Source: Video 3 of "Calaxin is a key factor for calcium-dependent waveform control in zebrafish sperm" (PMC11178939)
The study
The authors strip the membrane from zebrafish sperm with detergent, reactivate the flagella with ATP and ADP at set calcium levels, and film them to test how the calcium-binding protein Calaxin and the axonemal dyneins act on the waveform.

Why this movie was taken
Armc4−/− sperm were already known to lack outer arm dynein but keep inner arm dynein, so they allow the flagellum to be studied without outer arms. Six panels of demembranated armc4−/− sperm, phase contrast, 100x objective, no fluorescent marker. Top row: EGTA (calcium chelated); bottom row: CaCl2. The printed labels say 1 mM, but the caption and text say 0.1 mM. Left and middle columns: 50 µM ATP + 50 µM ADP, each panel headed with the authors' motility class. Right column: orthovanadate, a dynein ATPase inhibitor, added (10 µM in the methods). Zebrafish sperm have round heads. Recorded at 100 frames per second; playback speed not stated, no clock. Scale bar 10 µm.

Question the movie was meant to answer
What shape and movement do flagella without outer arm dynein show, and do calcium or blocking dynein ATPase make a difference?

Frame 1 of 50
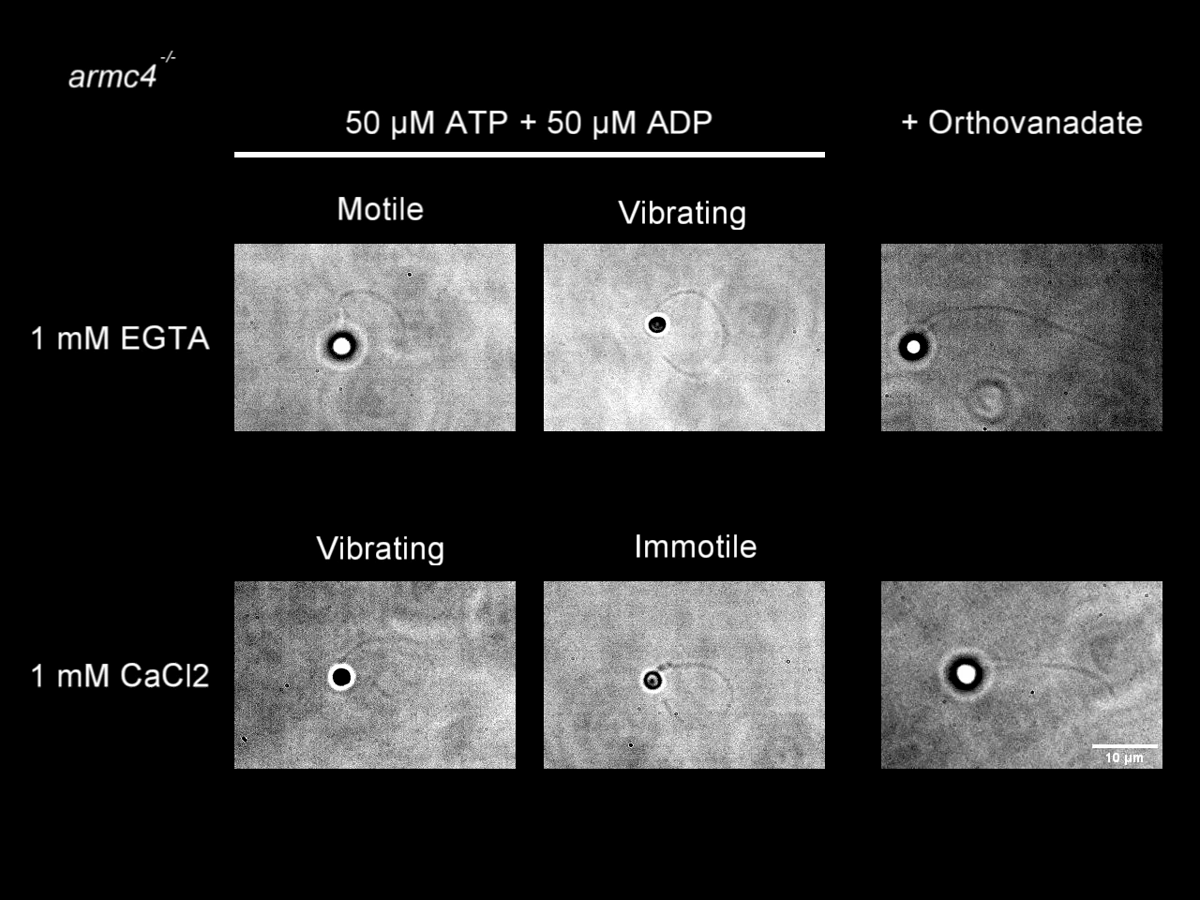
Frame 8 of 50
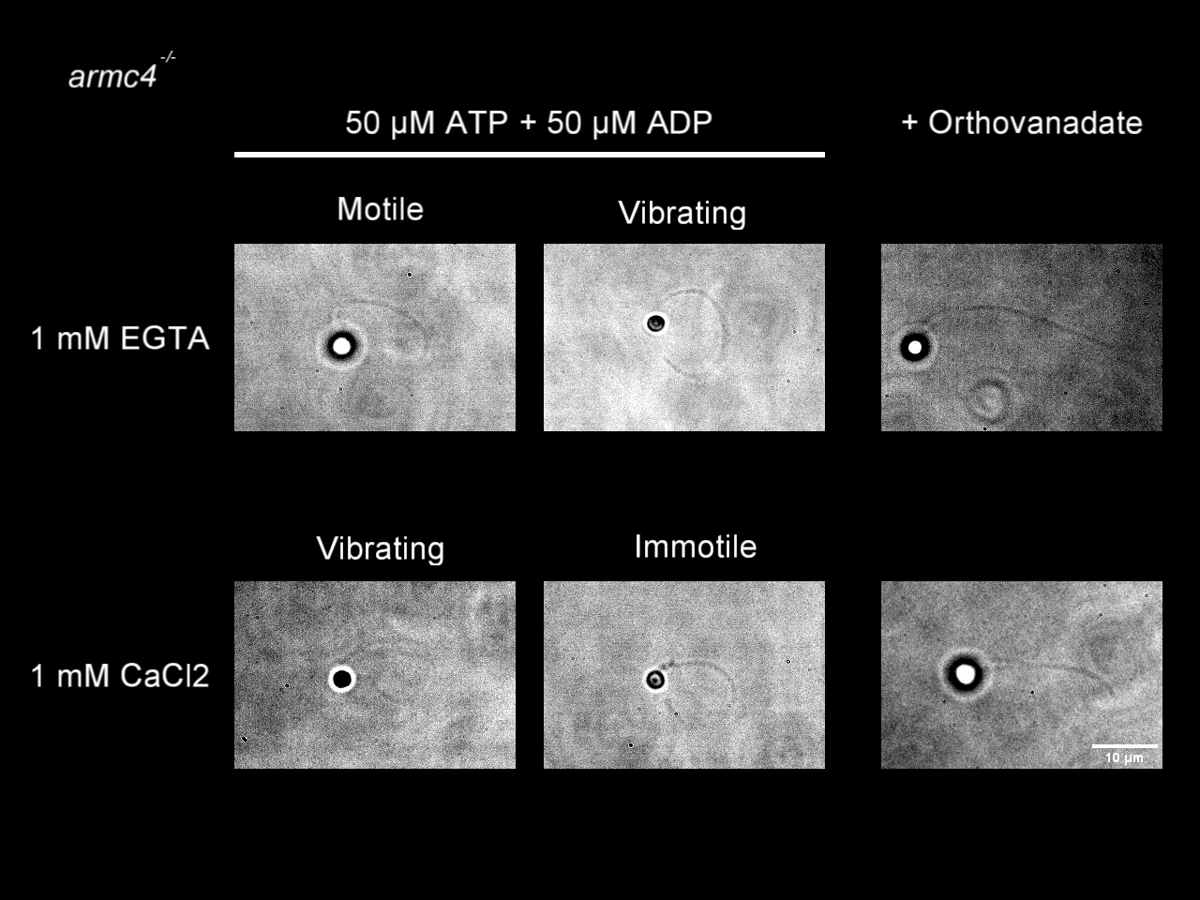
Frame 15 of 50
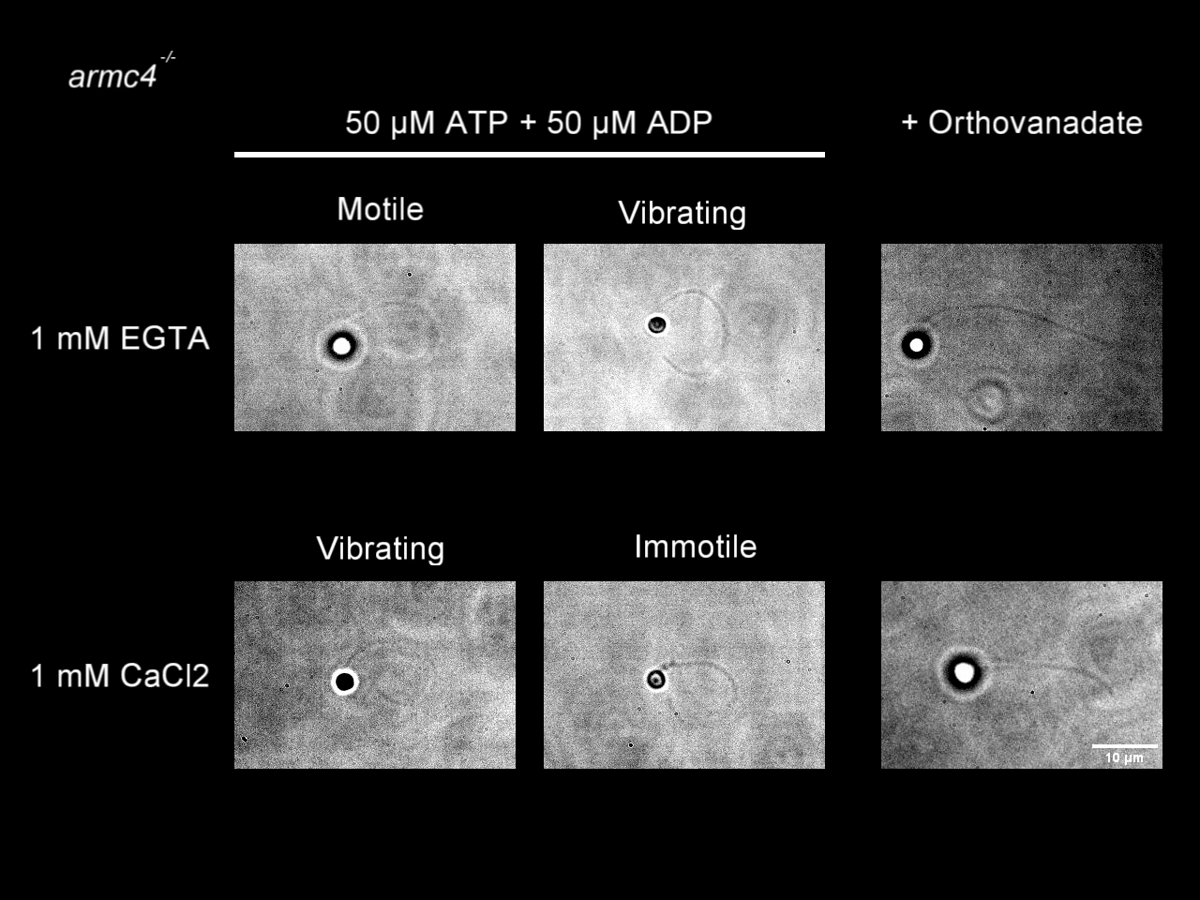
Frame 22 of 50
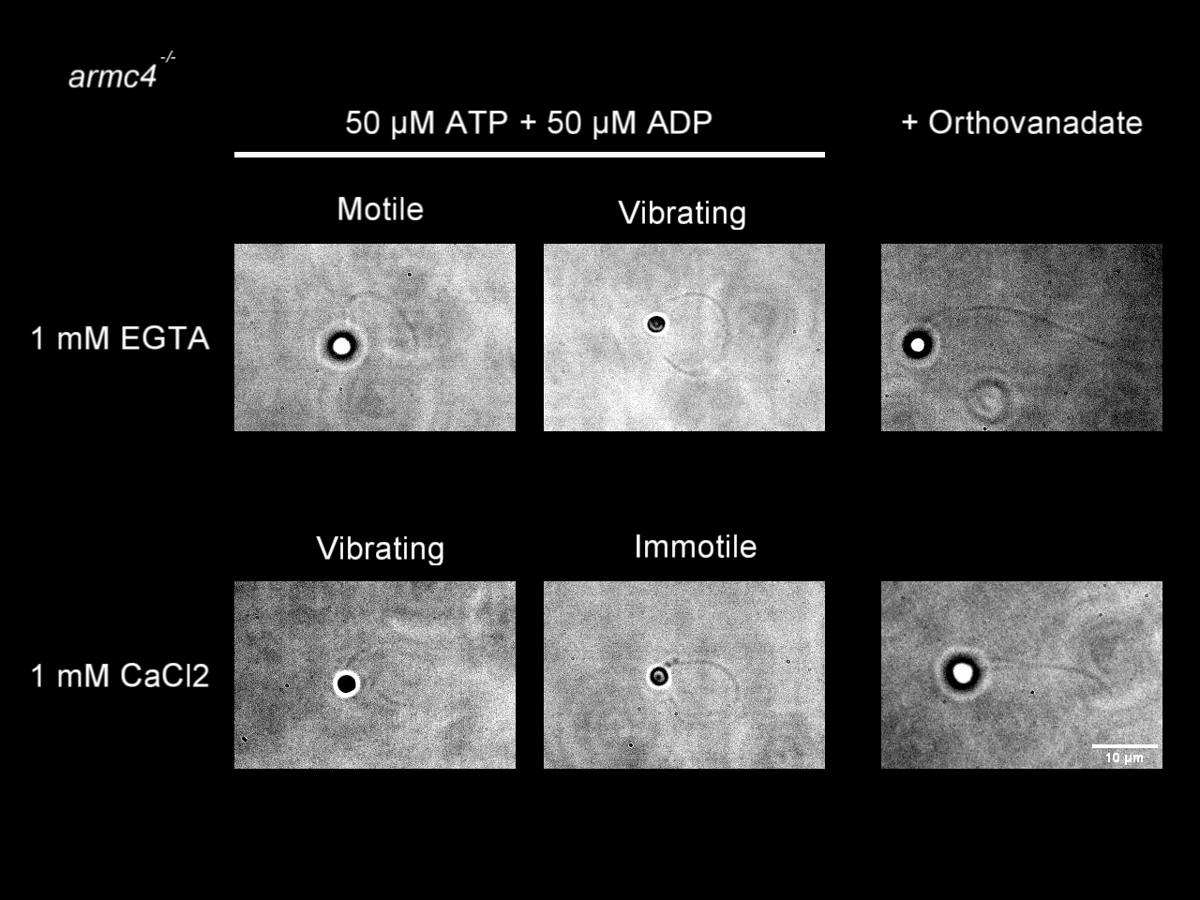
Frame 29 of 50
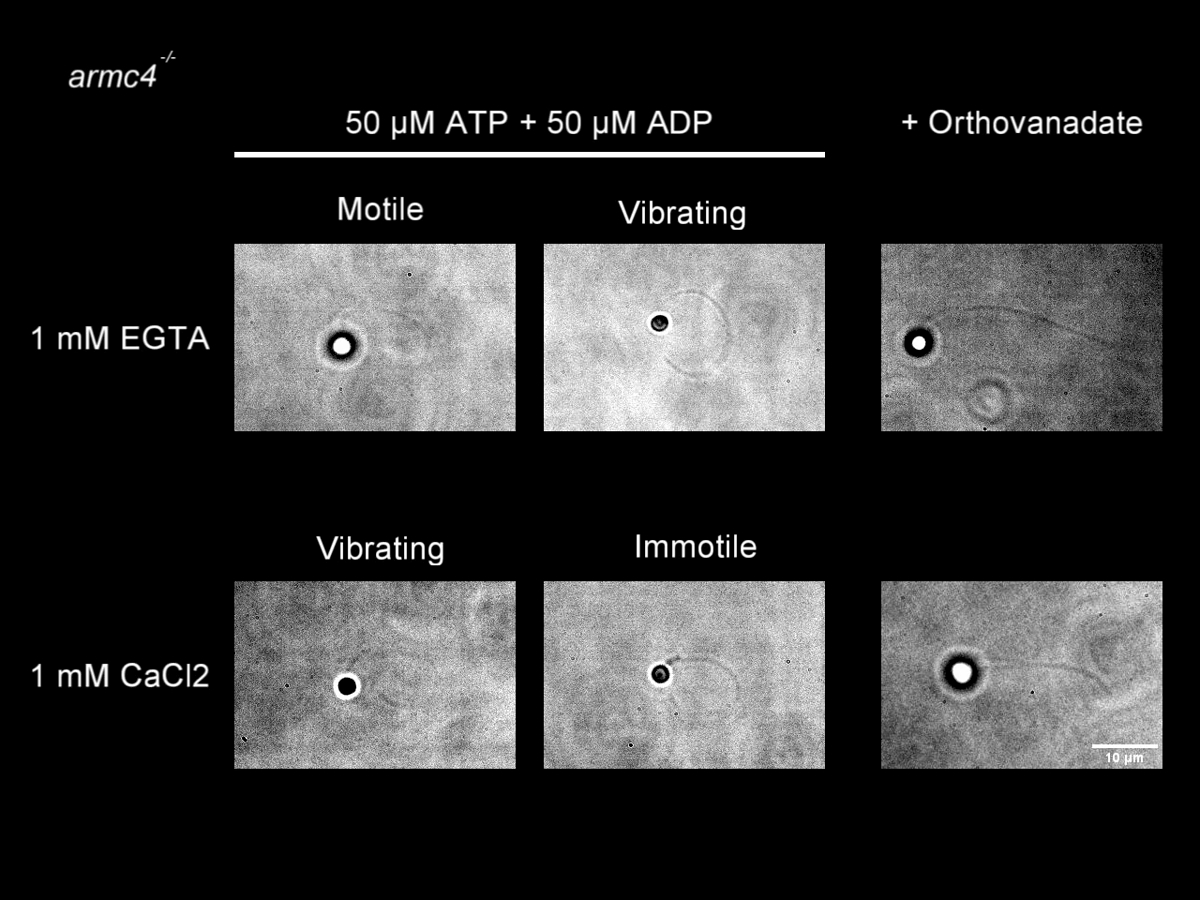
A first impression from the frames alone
Inner arms alone drive a rhythmic beat that rides on a lasting one-sided curl. Seen: arches of one bending sense form beside the head about every eleven frames and move outward. Between them the basal stretch straightens, with no clear opposite bend except perhaps a slight, brief one near the head. Averaged over the movie, the flagellum is still an arc of about 7 µm radius. Known: in Chlamydomonas axonemes the beat can be described as a wave on a static curvature. Inference: without outer arms, inner arms may supply a steady bias plus a separate oscillation, so one side of the axoneme is modulated without being overpowered by the other. In other work, armc4-/- sperm swim with a mostly normal waveform. The strong bias may therefore need low ATP, ADP or demembranation as well as outer-arm loss.

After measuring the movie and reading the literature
One sperm lacking outer dynein beats while curled
One membrane-stripped zebrafish sperm lacking outer dynein arms sends regular bending waves, about nine per second, down a tail that stays curled to one side and, beyond its base, hardly bends the other way.

One motile sperm without outer dynein arms was examined over 50 frames. It beats regularly: image autocorrelation returns at 11, 22-23 and 33 frames, and traces give about 8.7 Hz. Each cycle a bend of one sense forms 2-3 µm from the head, reaches 11 µm seven frames after passing 2 µm, and loses about two thirds of its oscillating strength. Beneath it lies a lasting arc of 0.152 rad/µm, radius 6.6 µm.

Beyond 6 µm the tail straightens between bends but hardly reverses: 0.3% of samples are negative, or 0.6% after refitting with weaker smoothing, with 0 of 50 frames below -0.05 rad/µm. Nearer the head a slight reverse bend may occur in up to 5 frames; a sixth is a mistrace. Against full confidence, the tracer fails on synthetic flagella from blind starts though not from near-true starts. I therefore checked overlays of all frames, which show the one-sided shape directly. The observation is confirmed for this sperm; none of the three other ATP+ADP panels shows the 9 Hz beat.

The proposed refutation by wild type fails: wild-type models at the same nucleotides average about 0.02 rad/µm in EGTA, and all 8 Video 2 panels show both bend senses by eye.

The interpretation is partly supported. Vanadate straightens armc4-/- flagella, so the curl is active, and inner arms are its likely source by elimination. But calaxin-/- tails are nearly straight in EGTA in the region marked OAD(-) (2 of 2 plotted), and intact armc4-/- sperm swim with mostly normal waves. Missing outer arms locally is thus not enough; detergent, damage or loss along the whole tail must matter. Whether bias and oscillation are separate mechanisms is untested: splitting a waveform into mean and oscillation does not show two generators.

The paper already plots the curl (Fig S3B, about 0.15 rad/µm), uses the same split for other genotypes, and lists about 1 of 9 as motile. It does not trace the motile armc4-/- beat or say that its bend fails to reverse. Outer-arm-less Chlamydomonas oda1 axonemes are already described as a travelling wave after removing a static mode. What is new is a description of one sperm: a new case of a known kind. The useful next step is to trace more motile armc4-/- models across ATP and calcium and ask whether reverse bends appear once the wave exceeds the curl.

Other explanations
1. Axoneme damage or dynein loss after detergent, with OAD loss as sensitiser (about 22%). The authors raise this and most flagella only vibrate or stop. Against: the beat is regular and the curl relaxes in vanadate.
2. Passive bend (about 5%). Against: vanadate straightens 6 of 6 (means), and fixed armc4-/- flagella in Fig S1 are straight to mildly curved, though fixation and spreading differ.
3. Tail adhesion holding the arc (about 5%). The head is stuck, but the tail sweeps several µm.
4. Out-of-plane beat whose reverse bends are hidden (about 6%). The base is defocused; the distal tail is mostly sharp.
5. Tracing artefact (about 2%). The blind-start failure is a real weakness, but overlays of all frames show the one-sided shape directly.
6. Ordinary calcium asymmetry. EGTA is present; the WT pCa4 mean is about 0.088 rad/µm and the example still reverses.

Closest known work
Nearest: PMC11178939 (source, opened): same sperm and curl, same decomposition. What is left as new is the description of the single motile armc4-/- beat: rhythm, decay, near-absence of reversal.
PMC12242449 (passages opened): reactivated Chlamydomonas axonemes including oda1 (no outer arms), a travelling wave after subtracting a static mode. Same kind of beat; differs in organism, 1 mM ATP in standard buffer, and flat rather than decaying amplitude.
PMC4924999 (passages opened): static curvature plus fundamental mode in wild-type and mbo2 axonemes; similar beats with or without static curvature. No OAD mutant in the passages read.
PMC10139691 (passages opened): intact armc4-/- zebrafish sperm, slower but mostly normal waves, no lasting curl reported.
PMC10061002 (passages opened): Ciona calaxin and asymmetric bend initiation with outer arms present.
PMC5349678 (one passage opened): Chlamydomonas oda3-6, background only.

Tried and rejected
Integer folding blurred shapes. A single-harmonic phase slope gave 166 µm/s; curvature lags give about 130 µm/s proximally and are preferred. The first per-panel spectrum missed the visible beat; a repeat with head registration recovers it in the motile panel (lags 11, 22-23) and finds no 9 Hz beat in the other three. Vibrating-EGTA shows no clear period; vibrating-CaCl2 and immotile-CaCl2 share a peak near lag 5 (about 20 Hz). A similar 22.5 Hz peak appears in the EGTA vanadate panel, so I take it as whole-field or head shake, not beating. Blind-start tracing fails on synthetic data. Automatic tracing of two Video 2 controls gave 53% negative curvature, but some traces derail, so only the presence of both bend senses is used. No scale bar was recovered in Video 2; absolute comparisons use Fig 3.

